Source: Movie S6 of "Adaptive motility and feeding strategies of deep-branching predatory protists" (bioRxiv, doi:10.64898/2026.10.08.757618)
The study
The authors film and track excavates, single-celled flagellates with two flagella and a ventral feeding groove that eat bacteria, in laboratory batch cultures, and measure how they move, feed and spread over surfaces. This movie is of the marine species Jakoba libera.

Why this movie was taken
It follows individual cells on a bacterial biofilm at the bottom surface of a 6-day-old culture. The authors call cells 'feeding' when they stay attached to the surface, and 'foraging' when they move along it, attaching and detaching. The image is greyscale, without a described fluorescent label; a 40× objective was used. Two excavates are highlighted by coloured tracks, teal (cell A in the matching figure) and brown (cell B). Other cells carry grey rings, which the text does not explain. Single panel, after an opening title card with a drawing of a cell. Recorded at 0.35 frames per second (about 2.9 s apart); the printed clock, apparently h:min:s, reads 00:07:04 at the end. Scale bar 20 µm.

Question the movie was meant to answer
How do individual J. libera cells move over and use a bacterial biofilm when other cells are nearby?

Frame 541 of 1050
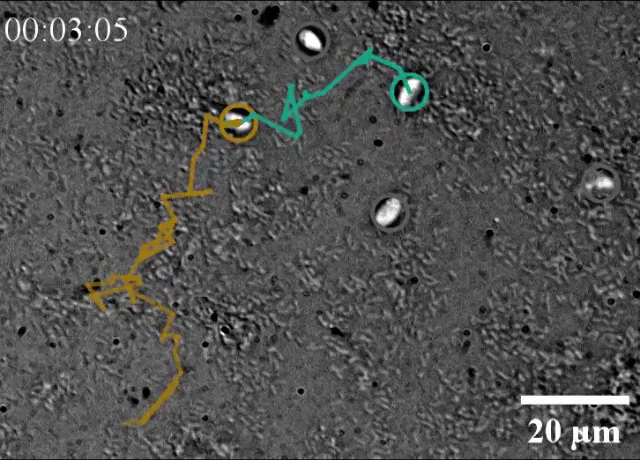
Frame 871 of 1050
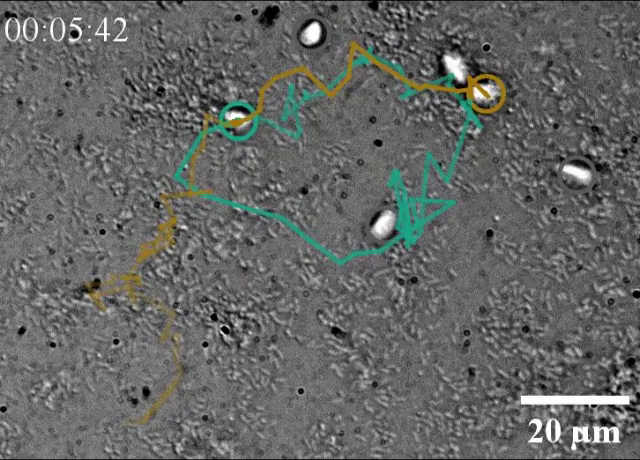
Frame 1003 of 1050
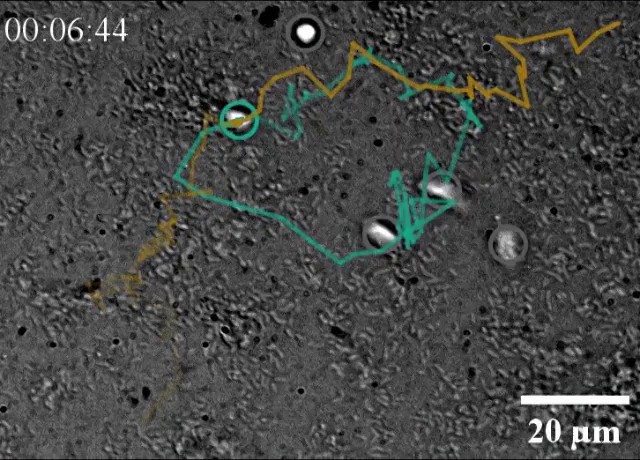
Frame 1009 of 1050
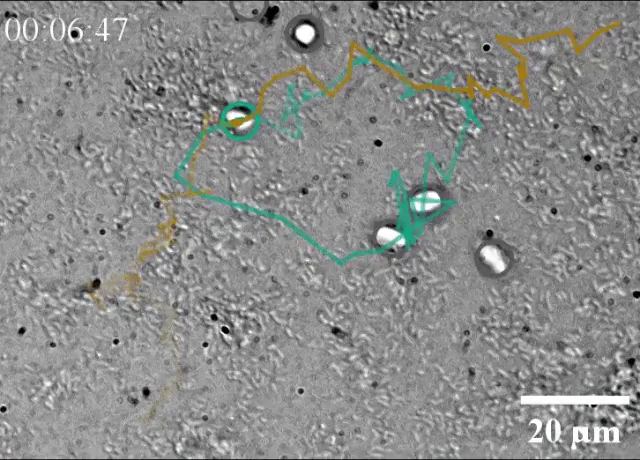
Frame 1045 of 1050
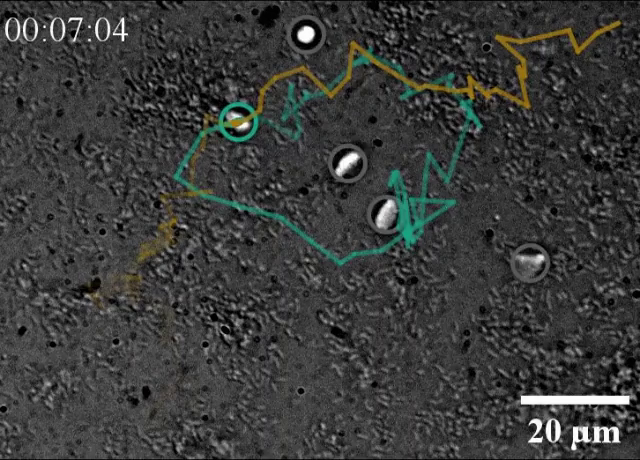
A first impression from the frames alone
A's shuttle strokes fan out from one end beside the resident, and a later forager goes out and back in the same place. Seen: A's repeated strokes, up to about 13 µm long, overlap strongly and spread like a narrow fan with its common end close to the resident. Minutes later a different cell surges, falls back and surges again over nearly the same ground. Inference: a fan with a fixed apex suggests an anchor outside the cell, and use by two cells suggests that the anchor belongs to the place. It could be a strand in the biofilm, a sticky patch, or the resident's own flagellum catching passers-by. The notes explain shuttling by the cell's own sticking flagellum, which does not by itself predict the same location for two cells.

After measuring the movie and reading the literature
Cell shuttles from a bacterial patch's edge
One foraging flagellate came back three times to the edge of a bacterial patch between darts of up to about 12 µm, but the later cell said to repeat this at the same place passed by without reaching that point.

Jakoba libera forages by jumping over a bacterial lawn and sticks by its anterior flagellum to feed. Does one spot beside a resident act as an anchor that catches different foragers? The test this needs, an apex shared by two cells, came out against it. The later cell stays at least 7.5 µm from A's common end in 15 of 15 positions, and no detected cell but A comes within 4.0 µm of it in the whole movie. High-speed film and staining cannot be had here.

What is seen is one cell's behaviour. Over about 50 s, A lies near one point in 6 of 18 images and makes 3 excursions and 3 returns, reaching 7-13 µm. Drift is under 0.5 µm. 'Narrow fan' is too neat: one excursion swings east, and the stroke lines do not cross at the common end. Images are 2.86 s apart, so the drawn strokes join sparse samples. Even the recurrence is weak: it never arose in 1000 shuffles of a window chosen after the fact, but did in 35 of 400 shuffles of A's whole forage, and the two-step tests are not significant.

The later cell crosses some of A's ground. It surges, falls back once and drifts west; only 3 of 14 positions are within 2 µm of a point of A's shuttle, all at the far tips.

The common end lies at the edge of a bacterial patch. With cells masked, texture is at the 65th percentile there and rises to the 83rd just below, against the 8th-9th at the tips. It is also 4-6 µm from the resident's usual place, though the resident was 8-12 µm away during the shuttle. The resident moves more while visitors are near, but also wandered off with none close, so contact is unproven.

B makes reversing strokes elsewhere without a resident, yet returns to one point at most once, so it matches the strokes, not the repeated returns. In Movie S1 an attached cell swings about its own stuck flagellum over about 8 x 7.5 µm, and the flagellum is 13.4 µm long. A's body axis, however, does not point at the common end. Own tether and repeated patch visits remain unseparated and untested.

The paper draws this track (Fig. S8) without discussing the shuttle, and describes attach-detach jumps and hotspot foraging. I put patch-edge foraging by one cell at about 70%, chance at 20%, and a shared strand or a catching flagellum at 5% each.

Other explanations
1. Chance recurrence in a reversing walk (about 20%). For: 35 of 400 shuffles of the whole forage do as well; two-step tests p = 0.22 and 0.86. Against: 0 of 1000 in the narrower, post-hoc window; 6 of 18 images at one point.

2. Strand or sticky patch that catches different cells (about 5%). For: A's 3 returns. Against: 0 other cells detected within 4.0 µm of the point in 150 images; later cell no closer than 7.5 µm in 15 of 15 positions; no strand visible. Below optical resolution it is not excluded for A alone.

3. Resident's flagellum catching passers-by (about 5%). For: A is about 6-12 µm from the resident in 17 of 18 shuttle images, within reach of a 13 µm flagellum; the resident's steps are larger while A shuttles (mean 1.51 vs 1.00 µm, n = 18 and 93, p = 0.009) and also in the later visit (1.72 µm, n = 10). Against: the resident shifts about 5 µm net during the shuttle while A's near end stays put; it began to move off while A was over 20 µm away (images 64-73) and was about 9 µm off again near image 130, with no visitor close. Steps are autocorrelated and detections noisy, so p is too small; contact is untested.

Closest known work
Nearest, opened: the source preprint 10.64898/2026.10.08.757618 (no PMC id): the same drawn track, flagellar attachment and hotspot foraging. Left as new: only that A's strokes share a near end at a patch edge, in 1 cell.
PMC12423646 (opened by passages): same, many flagellates attach while foraging, some by one flagellum; differs, about feeding currents, no shuttling or shared anchor.
PMC13128348 (search abstract only): prey attachment by excavate-like hunters; no surface shuttling.
PMC6212452 (search abstract only): suspension-feeder and swimmer forms of a jakobid relative; no shuttling.
Six searches found no paper on a place-bound anchor used by several flagellates. The source's reference 10, cited for flagellar attachment and probably the nearest published account, was not found and not read.

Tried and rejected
Went against the finding: shared apex with the later cell (0 of 15 positions within 7 µm); any other cell near the apex (none detected within 4.0 µm).
Went against my own reading: texture at the common end falls from the 89th to the 65th percentile once cells are masked; B returns to one point at most once; whole-forage and two-step tests are not significant; no radial body alignment. Reversals are no more than slightly commoner in the shuttle: 44% of 16 turns, against 36% of 11 for A before it and 35% of 20 and 31% of 16 for B.
Unusable: stroke-line apex fit, strokes nearly parallel; S1 pivot from body axes, which fell inside the body cloud; S2 automatic tracking, first pass swamped by moving bacteria, second pass with up to 5 and 6 returns but jumping links, not relied on.
Confounded: resident-step test. Checked and not the cause: drift, held frames.

